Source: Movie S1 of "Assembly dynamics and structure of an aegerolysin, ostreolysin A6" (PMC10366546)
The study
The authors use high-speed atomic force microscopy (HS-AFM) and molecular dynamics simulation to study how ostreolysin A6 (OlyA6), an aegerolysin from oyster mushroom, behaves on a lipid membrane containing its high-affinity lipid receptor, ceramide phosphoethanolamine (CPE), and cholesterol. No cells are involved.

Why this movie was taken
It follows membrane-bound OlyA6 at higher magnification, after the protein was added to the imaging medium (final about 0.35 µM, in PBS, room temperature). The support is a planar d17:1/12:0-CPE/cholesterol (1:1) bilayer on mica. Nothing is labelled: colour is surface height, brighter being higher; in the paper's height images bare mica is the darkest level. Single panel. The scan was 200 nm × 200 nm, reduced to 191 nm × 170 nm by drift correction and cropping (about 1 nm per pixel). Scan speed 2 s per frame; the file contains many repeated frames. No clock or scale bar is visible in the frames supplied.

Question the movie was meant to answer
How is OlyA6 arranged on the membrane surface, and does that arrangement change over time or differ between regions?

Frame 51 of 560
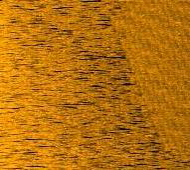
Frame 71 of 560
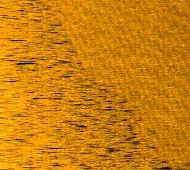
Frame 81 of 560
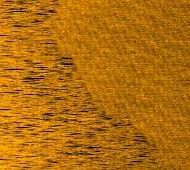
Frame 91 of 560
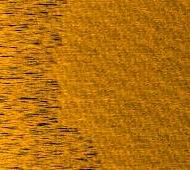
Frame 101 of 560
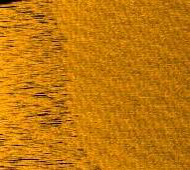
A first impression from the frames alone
Fluid-like and crystalline OlyA6 coexist across a border only a few nanometres wide, with no obvious height step, and the crystal takes over. Seen: on the same scan lines, one side has short dips that rearrange in every scan and the other is calm with an oblique lattice (about 14.4 and 10.5 nm in the notes). The calm side grows from about a quarter of the view to nearly all of it. One lattice orientation persists, and no second calm island appears ahead of the rim. Inference: a crowded two-dimensional fluid of bound OlyA6 orders by adding to one existing crystal rather than by nucleating locally, with little change in coverage or height. The background mentions neither a phase transition nor coexistence.

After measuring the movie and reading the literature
Mobile mushroom protein layer crystallises behind one front
In this one movie a crowded, restless layer of a mushroom protein on an artificial membrane turns into an orderly crystal behind a single sharp edge, as the source paper already shows, and the restless side reads lower mainly because of its flickering dips.

In this single movie OlyA6 is seen in two states at once: a layer of short dips that differ in every scan, and a calm area carrying a crystal lattice. The first reader saw this correctly, but it is the subject of the movie in the source paper. The one added claim, no height step, does not hold as written.

No repeat movie, faster scan or force series exists, so every count below is scans of one border. The 560 frames hold about 56 scans, and frames 51-231 last about 38 s. The calm side has spots at 6.5 and 14.4 nm, as in the paper. In the same scans the streaky side has no 6.5 nm power above background, and 0 of 6 tests in three all-streaky scans pass a larger null. The 14.4 nm test is weak: one scan exceeded a smaller null. The streaky pattern does not last between scans; the crystal pattern does, weakly. The change takes about 4-6 nm. Streaky cover falls from 98% to 6.5% at equal mica exposure, so drift does not explain it.

One main domain is present in 19 of 19 scans. Small patches in scans 2-3 reach 282 and 353 pixels, near the control maximum of 268, and rotated or small islands would be missed. Nucleation itself is not seen.

The streaky side is darker at the rim in 15 of 15 scans, by a median of 13.5-31 red levels against at most 4 at a mock rim. Excluding dips leaves about 7.5 levels, beyond control in 13 of 15. Most of the step is therefore flicker, not a shift of the whole layer. The rest could be packing or tilt, or the tip averaging over mobile molecules; this movie cannot separate them. Fig. 5 of the paper describes average height subsiding where fluctuations are large.

A pure tip artefact is unlikely as the cause of the two textures: they share scan lines, the border is oblique and moving, and dips are symmetric. That the streaks are diffusing protein is inferred.

The source paper reports random-to-crystalline rearrangement, shows this border in Fig. 3A and B, and states continuous growth of one domain. Annexin-V gives the same sequence. What is left is a border width and a small apparent step of uncertain cause.

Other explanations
1. Tip-force or feedback artefact as sole cause of the streaks (4%). Against: both textures share scan lines and settings, the border is oblique and moves, mean dip profiles are nearly symmetric along the scan in 4 of 4 scans. Not tested: a force series. As sole cause of the apparent height step it is the slight favourite (55%), because excluding dips removes about two thirds of it.
2. Streaky side mostly bare bilayer (3%). Against: strong dips cover only about 6-8% early, and the paper's protein layer is 12-14 nm against a 7 nm bilayer. A modest coverage deficit is not excluded.
3. Stage drift of a fixed border as sole cause (2%). Against: at the same mica area streaky cover is 98% then 6.5%. Drift does affect individual steps.
4. Streaky side is a lattice moving rigidly between scans (3%). Against: 0 of 6 single-scan tests above null. For, weakly: scan 1 at 14.4 nm exceeded the smaller null. A lattice moving within a line time is not excluded.
5. Growth by merging of local nuclei instead of one domain (about 8%). Against: 19 of 19 scans with one main component. For: 282 and 353 px patches in scans 2-3, and poor sensitivity to small or rotated islands.
6. Underlying lipid boundary: a fixed one is excluded by the moving border; lipid ordering that follows the protein is untestable here.

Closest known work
PMC10366546 (source, opened): nearest. Same movie, same conclusion (random layer ordering by growth of one domain) and same border in Fig. 3. Left as new: a border width of about 4-6 nm and an apparent step whose cause is unresolved.
PMC6255864 (opened passages): nearest independent case. Annexin-V by HS-AFM: mobile molecules seen only as fast-scan streaks, full coverage (32 s) before p6 crystal formation (within 40 s), lattice partly covering the membrane. Differs: another protein, calcium driven.
PMC6957514 (opened passages): annexin-V lattice, leading-edge association/dissociation and growth to full coverage. Differs: another protein; partial coverage in the edge experiment.
PMC10975569 (opened passages): later aegerolysin-lipid paper; its AFM/crystal passages contain no OlyA6 2D-crystal result.
PMC6704365 (search abstract only, not opened): SbpA 2D crystal growth by real-time AFM; same class of process.
Other searches gave nothing closer.

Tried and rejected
Drift as the cause of takeover: rejected by matched mica positions. Hidden 6.5 nm lattice in the streaky layer: demodulated amplitude falls to 0.8, equal to its null, against 3.1 in the crystal. 14.4 nm demodulation: no contrast between sides, because streak noise fills that band, so not used. One-sided feedback tail on dips: none found. Front parallel to stripes: front angles in scans 5-15 scatter 38-111 degrees against a 67 degree stripe direction; no claim. Search for rotated islands: inconclusive, the noise is too high. A pure molecular height step as explanation of the grey step: weakened, since dip exclusion removes about two thirds; the exclusion threshold is itself relative to a local median, so the remainder is approximate. First border width was biased by its own fit and was replaced by the alternate-row check. Absolute heights: only a bound was attempted.

